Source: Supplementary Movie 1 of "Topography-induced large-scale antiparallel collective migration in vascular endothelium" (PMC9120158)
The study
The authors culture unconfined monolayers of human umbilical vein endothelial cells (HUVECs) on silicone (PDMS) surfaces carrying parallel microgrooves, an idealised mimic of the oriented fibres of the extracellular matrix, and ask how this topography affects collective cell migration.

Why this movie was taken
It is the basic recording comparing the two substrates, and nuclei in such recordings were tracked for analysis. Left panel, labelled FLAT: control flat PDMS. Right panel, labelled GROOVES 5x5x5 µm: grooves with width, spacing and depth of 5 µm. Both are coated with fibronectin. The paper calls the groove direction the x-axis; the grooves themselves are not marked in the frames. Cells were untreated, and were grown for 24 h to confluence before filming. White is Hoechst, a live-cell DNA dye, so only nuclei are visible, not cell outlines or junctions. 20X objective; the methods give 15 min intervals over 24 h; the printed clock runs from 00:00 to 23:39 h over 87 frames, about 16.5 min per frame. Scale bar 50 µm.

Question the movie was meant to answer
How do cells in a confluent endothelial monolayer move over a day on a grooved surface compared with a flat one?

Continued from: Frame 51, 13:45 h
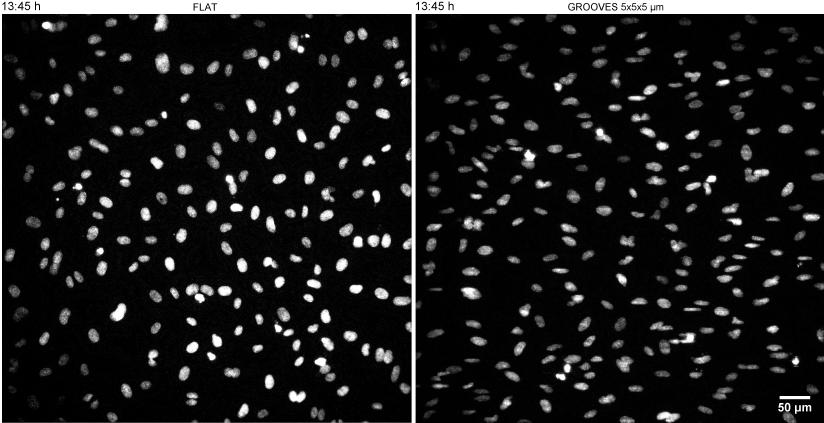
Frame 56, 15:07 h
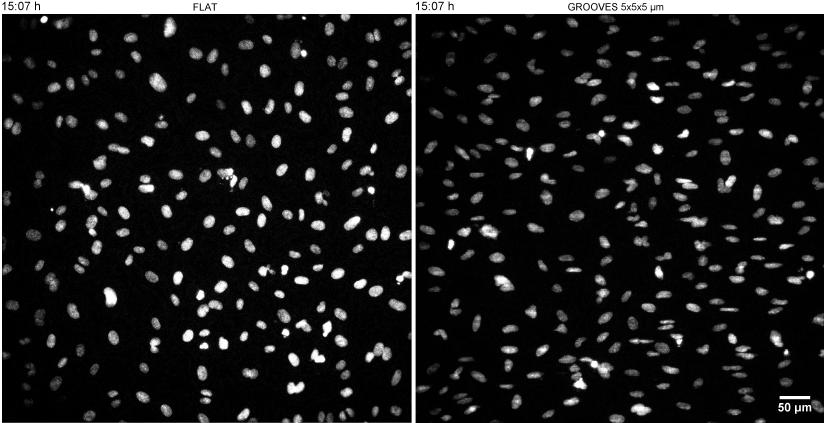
An endothelial cell on flat PDMS almost certainly dies by apoptosis. Its small nucleus condenses beside two ovals, then bursts within about a quarter hour into many tiny bodies, the clearest such sequence so far. Over the next 50 minutes the fragments stay clustered against the adjacent nuclei. Neighbours may be engulfing them, but without a membrane marker they could simply be lying on top.

Both sheets are slowing. Nuclei on flat PDMS now average about 15 µm per hour and those on grooves about 23, against peaks near 29 and 33 around seven to nine hours into filming. Growing crowding could do this, as nuclei have become more numerous, but fading health under repeated illumination could too.

On grooves, near one edge, a bright bar lying across the axis splits into two bodies about 15 µm apart along it. This fourth axial division strengthens the spindle-orientation idea without proving it. A large nucleus advances about 50 µm along the axis but drifts roughly 15 µm sideways, so guidance remains a bias even as the opposing lanes persist.

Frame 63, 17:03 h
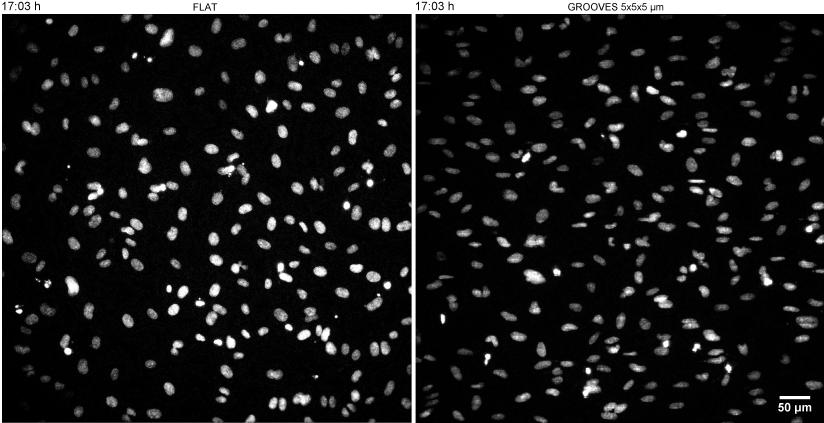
Endothelial cells on grooves now show their sharpest division into lanes. Position across the grooves predicts heading better than at any earlier time, and the boundaries between opposing bands lie roughly where they did hours ago. So a lane outlasts many cells' stay in it, as expected if neighbours keep one another aligned. A large nucleus advances about 50 µm with its lane, drifting some 12 µm sideways.

Four nuclei on grooves condense to bright bars lying steeply across the axis and split into matched bodies about 13-18 µm apart along it, then begin to dim like daughters decondensing. This burst of axial divisions makes groove-oriented spindles much more likely than chance.

Cells on flat PDMS can hold a heading too; what they lack is a common one. A large, bright nucleus travels about 60 µm one way in two hours, while an oval nearby goes roughly 45 µm and others barely shift. The fragments of the burst nucleus remain clustered against their neighbours, so clearance is slow. Another small nucleus rounds up and brightens, then has tiny bodies beside it, probably beginning apoptosis. A dim nucleus nearby becomes a compact, bright body within about a quarter hour; it could be entering mitosis or dying.

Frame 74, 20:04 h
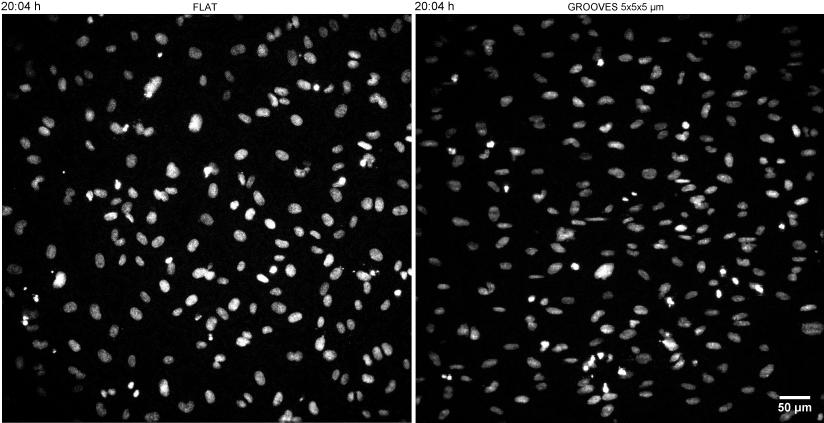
Endothelial cells on grooves turn persistence into long, straight travel. The large, bright nucleus, probably the one followed earlier, advances about 120 µm along the axis in three hours, at a fairly even pace and with under 10 µm of sideways drift, on the heading shared by its lane. A broad neighbour starts level with it on the same heading but nearly stalls after the first hour or so, so the ridges and the lane supply the track while each cell's own polarity or crowding probably sets its speed.

Division continues on both surfaces. On grooves four more crosswise bars split into matched pairs along the axis. On flat PDMS a nucleus condenses to an oblique bar and parts into two bodies about 16 µm apart across it, so there the division axis does not follow the groove direction. A large nucleus on flat also holds its heading for about 70 µm, but diagonally.

Death continues too. On flat, tiny bodies scatter over roughly 50 µm, probably apoptotic fragments spreading among moving neighbours. On grooves, the bright clump near the lower edge breaks into uneven compact bodies, which now favours cell death over simple overlap.

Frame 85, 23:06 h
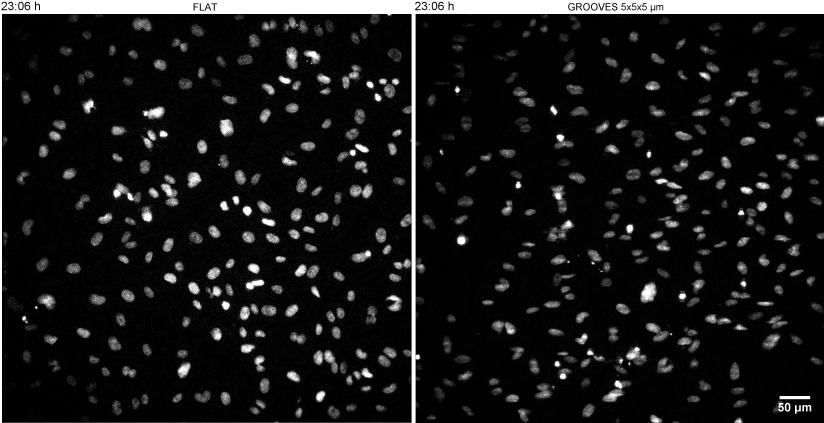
Guidance on grooves weakens but does not vanish late in the recording. The opposing lanes are still present, though cells in them now average only about 14 µm per hour, and those on flat PDMS about 9. The large nucleus keeps its heading and a steady pace for about 70 µm along the axis, but now also drifts roughly 35 µm across it, so its cell's polarity can carry it over the ridges. More neighbouring nuclei look oblique too, while travel still mostly follows the axis. A compact, round body moves nearly 60 µm along the axis the opposite way; it could be a rounded or damaged cell. Another nucleus divides, its daughters again parting along the axis. Near the large nucleus, a small bright one breaks into tiny bodies within about half an hour, probably apoptosis, and fragments remain visible two hours later.

On flat PDMS, mobility varies widely. A compact nucleus separates from a dim oval it overlapped and travels about 90 µm, while two compact nuclei nearby shift at most 10 µm in three hours. A close pair instead overlaps and reverses order without parting, so contact can last while positions change. One nucleus near an edge condenses to a bar and gives a matched pair, so division goes on. The fragments near one edge have largely disappeared from view, through clearance, dispersal or loss of focus.

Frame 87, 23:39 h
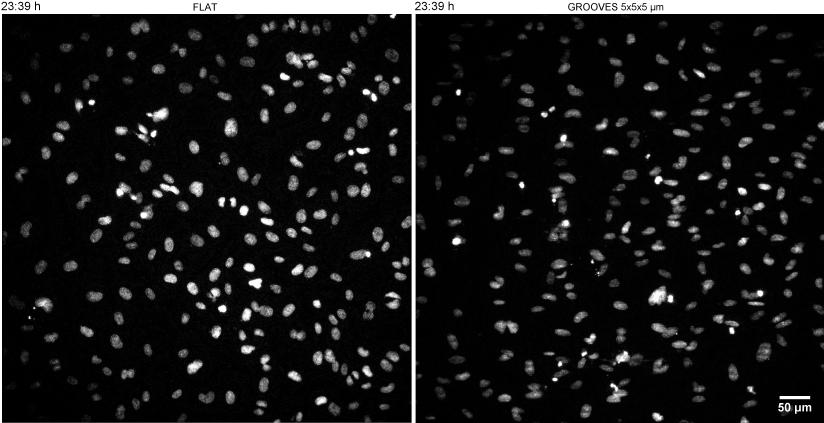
Endothelial cells on grooves are still dividing along the shared axis as the recording ends. In the upper sheet, a small, bright bar becomes two bodies about 15 µm apart along that axis within a quarter hour. This is another axial division that fits groove-oriented spindles.

A compact, round body beside the large nucleus, not the one that made the long trip earlier, closes about 30 µm on it and touches it. It then reverses by about 10 µm, matching the large nucleus's continued advance, so it was probably pushed or carried. That passive reversal suits a rounded, weakly attached or damaged cell better than a crawling one. The large nucleus keeps its heading for about 15 µm, so contact does not turn it.

On flat PDMS, shifts remain small and uncoordinated; one ragged, bright nucleus resolves into a dim oval and a compact body about 20 µm apart, probably separating overlap. After a day neither sheet is still, but both crawl at less than half their peak speed. Cells on grooves keep a shared axis, travelled in opposing lanes, while those on flat PDMS share only local headings.

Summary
Both endothelial sheets stay motile throughout the day, but they slow: tracked nuclei average up to about 29 µm per hour on flat PDMS and 33 on grooves near 07:00-09:00, and about 9 and 14 by 23:06. Crowding could contribute, as nuclei become roughly a fifth more numerous by mid-recording; phototoxicity is not excluded. In such monolayers, cells crawl by actomyosin and integrin adhesions while junctions couple neighbours; here only nuclei report this. On flat PDMS nuclei point in all directions. Small groups share headings (02:45), then split, slide past each other or circle (03:34-06:52), although some cells keep a heading for hours (17:03-20:04).

On grooves most nuclei already share an axis at 00:00, and cells travel along it both ways. The two directions become segregated into lanes roughly 100-200 µm wide, faint by 02:45, plain by 10:10 and sharpest near 17:03. One large nucleus covers roughly 355 µm by 08:31 with only about 25 µm of sideways drift, moving with its lane. Round and crosswise nuclei are guided too, so full confinement of the nucleus in a groove is not needed. Guidance is a bias: a large nucleus drifts about 35 µm across the axis between 20:04 and 23:06.

Division continues on both surfaces (flat: 03:34, 20:04, 23:06). Nuclear fragmentation, probably apoptosis, also appears on both, mostly late.

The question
On flat PDMS, cells move in every direction, with local coordination: about a third of moving nuclei head within 30° of the groove direction, as chance predicts. On grooves, 75-93% do. The grooves give an axis but not a heading. They also lengthen straight travel: a nucleus's velocity still correlates with itself after three hours at about 0.45 on grooves against 0.19 on flat, and after six hours at 0.27 against 0.03.

The opposing traffic is collective. Position across the grooves explains up to half of the variation in axial movement near 17:03, against about 6% if headings are shuffled, and the lane pattern persists for many hours. The study's companion velocity maps also show opposing bands on grooves. Contact guidance probably supplies the axis and cell-cell coupling the local agreement on heading, but this movie does not test junctions. Nuclei were tracked automatically in one field per surface, so replicates are needed.

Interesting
First, nuclei on grooves lose alignment (order about 0.75 at 00:00, 0.5 at 13:45, 0.35 at the end; elongation falls too), yet travel along the axis stays strong. HUVEC nuclei cyclically enter and leave grooves of this size (PMC11923911), so fewer sunken nuclei later could explain this; crowding or focus drift may contribute. Moderate confidence. Measure nuclear height in confocal stacks through time.

Second, fourteen clear divisions on grooves (06:03-23:39) all separate within about 20° of the axis, whereas three on flat take different directions. Interphase adhesion geometry can orient the spindle (PMC4910015), which the ridges may impose. Moderate to high confidence in the alignment, low in the mechanism. Score all divisions with labelled tubulin, varying groove depth.

Third, a nucleus on flat PDMS is drawn into a long strand in the first hour, recoils by 02:45, and then carries satellite lumps while crawling for at least ten hours. Stretching may have torn off micronuclei without killing the cell. Moderate confidence in the identity, low in the cause. Label lamin and a DNA-damage reporter, with low-light controls to test whether Hoechst illumination contributes.

